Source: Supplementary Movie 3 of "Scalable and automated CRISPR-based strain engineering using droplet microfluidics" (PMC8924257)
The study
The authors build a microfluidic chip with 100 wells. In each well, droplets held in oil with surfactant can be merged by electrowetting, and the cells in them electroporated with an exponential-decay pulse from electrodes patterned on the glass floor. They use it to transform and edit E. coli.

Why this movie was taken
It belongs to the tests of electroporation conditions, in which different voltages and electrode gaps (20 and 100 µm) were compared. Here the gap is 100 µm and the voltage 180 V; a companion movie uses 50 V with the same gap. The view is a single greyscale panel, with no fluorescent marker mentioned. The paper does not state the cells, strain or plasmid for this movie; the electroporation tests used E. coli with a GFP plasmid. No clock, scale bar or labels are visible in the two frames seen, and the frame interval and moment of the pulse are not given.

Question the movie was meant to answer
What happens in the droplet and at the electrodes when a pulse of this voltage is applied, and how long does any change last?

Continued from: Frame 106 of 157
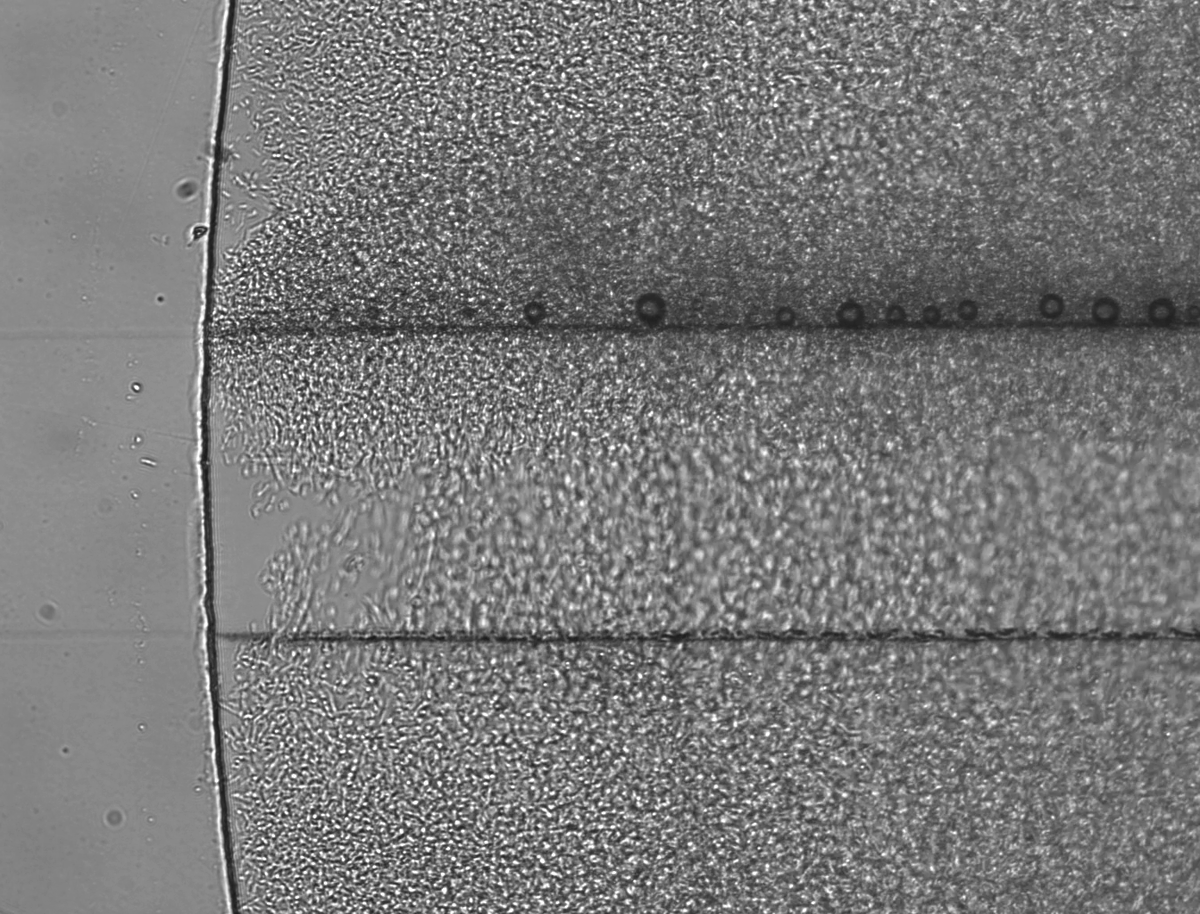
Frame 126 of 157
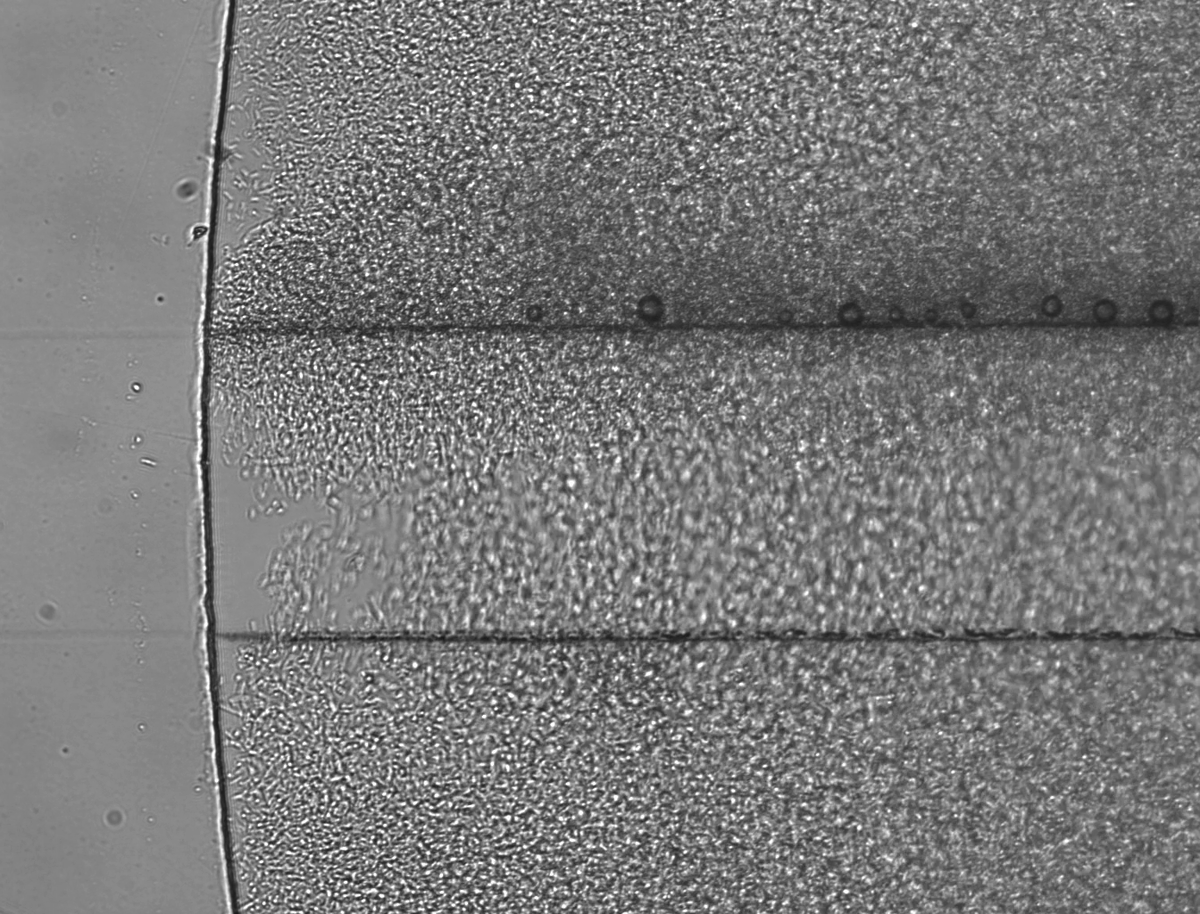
The droplet is still losing its electrolysis gas by slow dissolution, and nothing suggests a second pulse. Several mid-sized bubbles that were crisp rings have faded to faint spots. The largest remain in place but keep shrinking, to roughly 8-9 µm across, with thinner and paler rims. On the opposite edge the dark fragments do not change, which continues to fit a solid deposit or damage on the electrode.

The cells keep the imposed zones. Rods in the pale zone of the gap still lie across it, now more strongly than before the pulse, and some form short chains in that direction near the pocket. The coarse texture over the electrode beyond the fragments stays where it was, so cells exchange little across that edge. The fine-grained band holds, and the pocket's remaining cells shift slightly without filling it. Local jostling therefore continues while large-scale mixing is very slow. Jostling needs no metabolism, so it does not show that the cells survived.

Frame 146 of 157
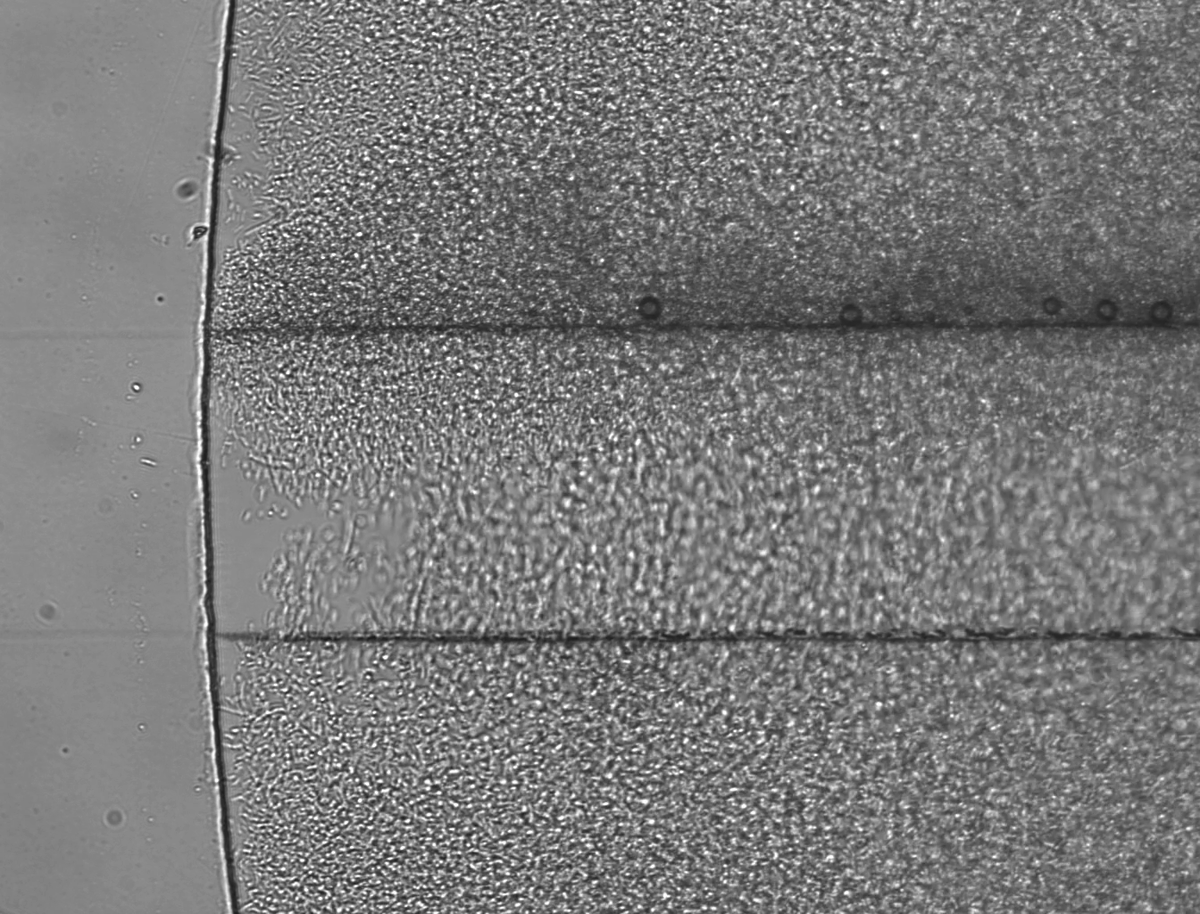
The droplet's gas loss now clearly includes the largest bubbles, so dissolution into the medium and oil is probably their fate too. Most of the small and mid-sized bubbles left fade to spots or vanish, and the surviving rings are down to roughly 7-8 µm. They keep shrinking, which argues against their being fed by gas from small ones. The opposite electrode's dark fragments persist unchanged, as a solid electrode product or damage would.

The cells keep the imposed zones. The fine-grained band's border creeps only a couple of micrometres, and the coarse texture past the fragments does not advance. Rods in the pale zone still lie across the gap. Around frame 144 the cells deep in the droplet smear slightly along the electrodes for about one frame and then recover, a brief flow that leaves the zones in place. Several cells around the mostly empty pocket stay close to where they were, so some may be stuck to the glass, which would help explain why it does not refill. The cell pattern is therefore outlasting most of the gas; viability remains untested.

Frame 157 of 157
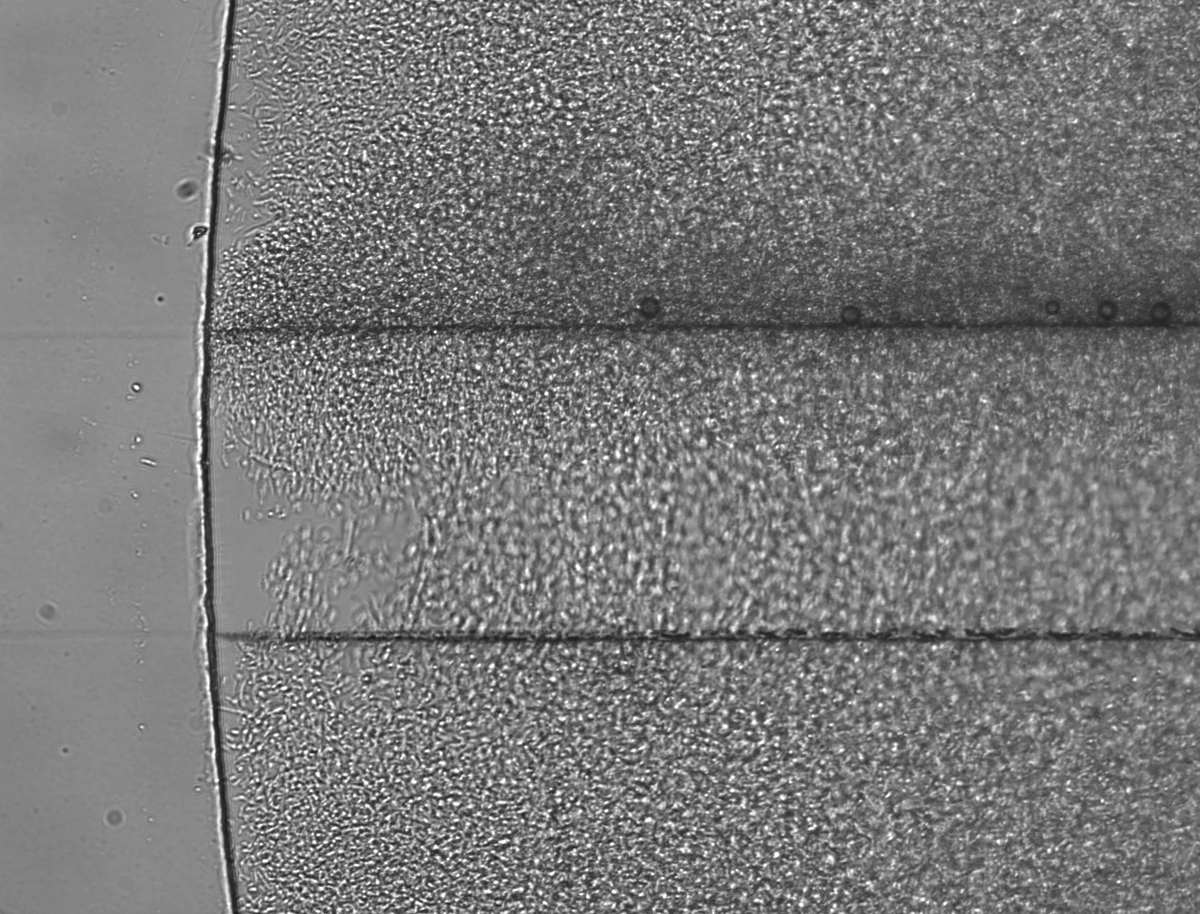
The droplet stays in slow relaxation, but deep inside it the suspension briefly flows again. Around frame 150 the cells there blur into streaks parallel to the electrodes, in the gap and over both electrodes, then regain their grain by the next frame, more strongly than in the similar event around frame 144. Bubbles and electrode edges stay sharp, so liquid probably carried the cells. No new gas appears, the motion is not confined to the gap, and it repeats, which makes a second pulse unlikely; a mechanical disturbance or a bubble event out of view is a guess. Cells near the oil barely respond, perhaps because crowding or attachment holds them.

The flow does not erase the imposed zones or the rods' alignment across the gap, and several cells bordering the mostly empty pocket stay put, supporting attachment to the glass. Five clear bubbles remain, about 5-8 µm wide, and all look smaller or paler than before. The cell rearrangement and the dark electrode fragments therefore last to the movie's end, whereas most bubbles do not. Membrane recovery and survival remain untested.

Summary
A droplet of densely packed rods, probably E. coli, spans two electrode edges. In general, a strong field opens membrane pores that admit DNA, but excess current splits water into gas and acid or base and can kill cells.

From frames 1 to 44 the suspension is steady. Rods in the gap lie mostly across it, those over the electrodes tend to lie along the edges, and dark material lines one edge. In frame 45 cell contrast drops about 15% everywhere while cells stay in place, as expected if the pulse fell late in that exposure. At frame 46 bubbles up to about 12 µm line the edge with the earlier deposit, the opposite edge gains broken dark material, and cells have shifted toward the bubbles. They form a dense, fine-grained band there, leaving a sparser, out-of-focus zone and an empty pocket at the oil.

Streaking fades within three to eight frames and the gap cells drift about 13 µm back, mostly within ten frames. All bubbles then shrink, small ones and those near the oil vanishing first, probably by dissolving; five remain clear at frame 157. Rods near the oil, disordered by the pulse, lie across the gap again by about frame 106. The cell zones blur only slightly, despite brief flows deep in the droplet around frames 144 and 150.

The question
The movie answers this largely for what is visible. The pulse causes abrupt electrolysis, gas at one electrode, dark material at the other, and displaced cells, while the oil interface holds. Streaking and backflow are brief, most bubbles disappear, and the cell zones, pocket and electrode fragments persist for at least 111 frames. The fragments do not shrink as the bubbles do, so they are probably solid rather than gas. The largest bubbles outlast the movie.

The supplement says the bubbles here take more than 11 s to disappear, against about 3 s for smaller ones at 50 V. If 11 s is the length of the record after the pulse, frames are about 0.1 s apart, which is an inference. The movie does not show pores, DNA uptake or survival.

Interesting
1. The cells gather beside and over the bubbly electrode. If it is the cathode, negatively charged cells should migrate away, so electrically driven flow may dominate, or the polarity is wrong. In the 50 V movie the electrode with only small bubbles also darkens, as if cells gather there, so bubble expansion is probably not the main cause. Polarity cannot be settled from the dark fragments either: cathodic reduction darkens indium tin oxide (PMC10895603), but the electrode material is not given here. The accumulation is fairly certain, the cause is not. Recording polarity and current, reversing polarity and adding neutral tracer beads and a pH dye would test this.

2. The coarse zone and pocket persist. Cells may be attached, damaged or at another height. Persistence is clear; damage is a guess. Z-stacks, propidium iodide and recovery of cells for plating would separate these.

3. The starting state may carry a history. Rods were already aligned, and one edge had a deposit and a neighbouring sparse patch, much as the opposite edge does afterwards. In the 50 V movie the rods show no order across the gaps before the pulse, lie across them at the pulse, and keep about half that order 70 frames later. An earlier pulse here is therefore plausible; its polarity is unknown. The return of alignment after this pulse instead hints at a weak sustained field or crowding. Filming from loading, with no-field and reversed-polarity controls, would test it.

